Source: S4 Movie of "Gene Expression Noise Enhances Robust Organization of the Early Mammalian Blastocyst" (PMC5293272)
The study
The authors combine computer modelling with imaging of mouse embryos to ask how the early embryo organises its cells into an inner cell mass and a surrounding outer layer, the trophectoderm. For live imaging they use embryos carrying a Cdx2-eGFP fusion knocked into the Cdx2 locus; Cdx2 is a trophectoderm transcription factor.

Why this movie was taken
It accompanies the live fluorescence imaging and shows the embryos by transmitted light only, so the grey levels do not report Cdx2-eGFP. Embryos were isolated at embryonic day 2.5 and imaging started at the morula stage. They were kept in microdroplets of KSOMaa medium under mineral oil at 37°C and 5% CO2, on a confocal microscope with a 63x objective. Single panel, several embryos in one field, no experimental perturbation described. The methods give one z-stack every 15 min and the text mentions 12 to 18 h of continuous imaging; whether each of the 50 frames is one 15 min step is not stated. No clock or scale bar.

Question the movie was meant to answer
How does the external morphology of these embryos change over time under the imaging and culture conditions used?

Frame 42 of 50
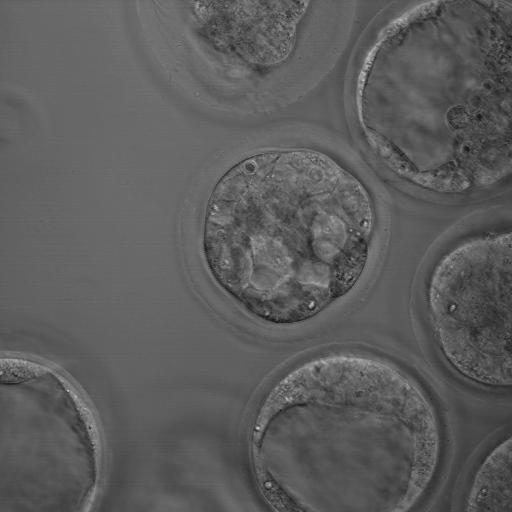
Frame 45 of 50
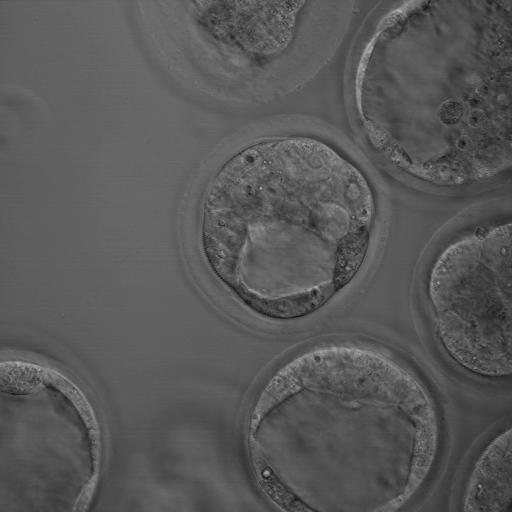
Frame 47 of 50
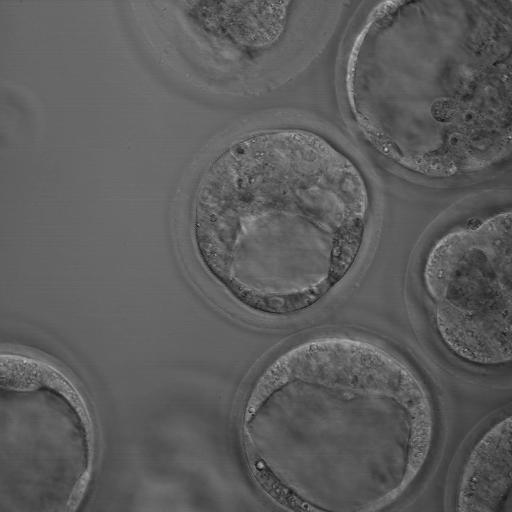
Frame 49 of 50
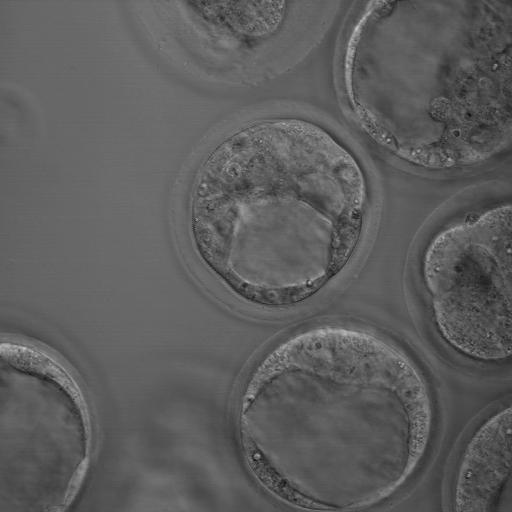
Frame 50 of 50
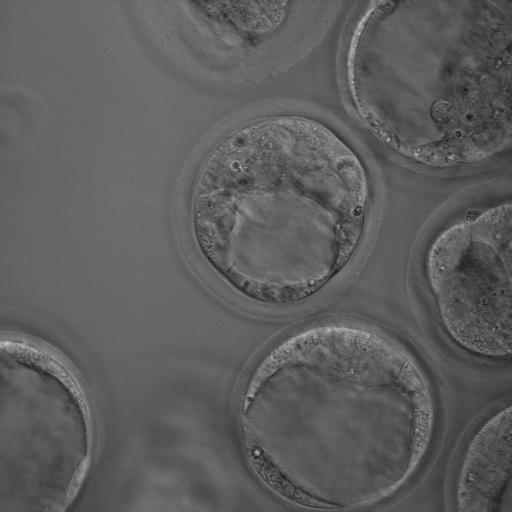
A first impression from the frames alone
A pale oval next to the blastocoel neither merges nor steadily drains, and is later deformed by it. Seen: the oval becomes distinct around frames 40 to 43, where a rounded cell profile lay earlier. It has an internal line at frame 42, is round and crisp at 43 to 44, looks smaller at 45, then is longer and flattened against the cell mass by 47 to 50. Neighbouring pockets merged over the same period. Inference: it could be a secondary lumen behind a stronger contact, an intracellular vacuole, or a pale, swollen or blebbing cell squeezed by the cavity. If it is a lumen, its survival beside a much larger one would not fit simple coarsening, in which small lumens empty into large ones. Its place on a former cell profile makes a vacuole or a cell a serious alternative.

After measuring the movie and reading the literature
A second fluid pocket beside the embryo cavity
In one mouse embryo a pale, probably fluid-filled pocket appears beside the main cavity and still looks separate when the movie ends, most likely an ordinary late pocket of the known many-pockets-to-one stage, seen in one plane and not followed to its outcome.

Fluid in a mouse morula first collects in several pockets, which then merge into one cavity. The first reader saw a pale oval that stays apart from the growing cavity and asked whether it breaks this rule. The evidence is one oval, in one of three cavitating embryos viewed, in one movie. The tests that would decide what it is (membrane or nuclear label, a tracer, the z-stack) are not available.

The oval is real. It starts around frames 35-36 as a bright spot at the corner of a rounded cell profile, whose arc remains visible beside it to about frame 39. At frames 40-42 it has two compartments with a line between them, and at 43 one. Its outline grows from 722 px at frame 40 to about 1240 px at 43.

Is it fluid? At frames 38-42 it is brighter than 33 of 33 cell areas in each frame, and a nearby pocket that opens into the cavity has similar early brightness and later smoothing. Against this, its early texture is coarser than most cells, its late brightness falls among them, and its late texture is low but not outside the cell range. It stays coarser than the main cavity, and edge shading does not decide. I put a fluid compartment at 75%, a pocket between cells at 50%, a pale cell at 25%.

Two details change. It is not smaller at frame 45. It does become longer at 47, but a second outline seen at 46 lies within that long shape, and the embryo shifts at 44-45 with lower sharpness afterwards. Squeezing by the cavity is untested. One late measure even shrinks, so slow draining in the last frames is possible.

Its survival does not contradict coarsening. Frames 43-50 span 1.75 h if each step is 15 min, which is not stated for this movie; published microlumina take 2-3 h to coalesce and apicosomes 2-3 h to be released after contact. Theory allows two pumping lumens to grow together first. An opening out of plane would be missed.

The source paper uses the movie to show normal development, and neither the passages read nor Fig 4 shows the pocket. S3 could not be matched. Two neighbouring embryos show no comparable satellite.

Conclusion: probably an ordinary late pocket of a stage already described (PMC6912163). What is left is one unlabelled example.

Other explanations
1) Pale, swollen or blebbing cell, or a cell coming into focus: 25%. For: coarse early texture, late brightness and texture overlapping cells, position over a former cell profile. Against: grows from a small spot while the profile's arc is visible; brighter than 33 of 33 cell discs at 38-42; no nucleus seen, but only one plane. 2) Intracellular vacuole or apicosome-like compartment: 20%. For: smooth round outline overlapping a cell profile; such structures are reported in normal embryos. Against: starts at the cell's corner. No membrane label, so not separable. 3) Recess of the main cavity: 5%. Not excluded by one plane. 4) Cavity squeezing as the cause of elongation: untested; joining of the second outline at 46-47 or a focal change fits as well.

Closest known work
Nearest: PMC6912163 (Ryan 2019, opened in passages). Same: normal mouse embryos have a multiluminal stage; microlumina coalesce over 2-3 h; apicosome-like structures in 19 of 92 E3.25 embryos are released into the lumen 2-3 h after contact. Differs: labelled membranes; the passages read do not describe one large satellite followed in transmitted light. Left as new: only this single unlabelled example, not a new principle. PMC8445475 (coarsening theory, opened in passages): two pumping lumens can both grow before coalescing; expects hydraulic coupling across an embryo. PMC8096435 (Myh9/Myh10 mutants, opened in passages): fluid inflates large vacuoles in single-celled embryos; supports the vacuole rival only by analogy. Dumortier 2019 (Science) was not opened, known from citations.

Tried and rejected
S3 as a nucleus test: not the same embryo as far as drift and neighbours show. Edge shading compared with the main cavity at 45 and 47: mixed, not diagnostic (cavity edges were placed by hand). Texture as proof of fluid: same-frame controls do not support it at 38-42 and only weakly support it later. My earlier statement that texture lay below the cells' 10th percentile at 43-45 is narrowed: with 33 same-frame discs it holds at 43-44 (2 of 33) but not at 45 (5 of 33). Late brightness: overlaps cells. Threshold for a small far-left pale patch that fades by 45: measurement failed, no claim made. Neighbouring embryos: 0 of 2 with a comparable satellite. Ten searches found no paper on a persistent large satellite lumen in normal mouse blastocysts; this cannot exclude one.

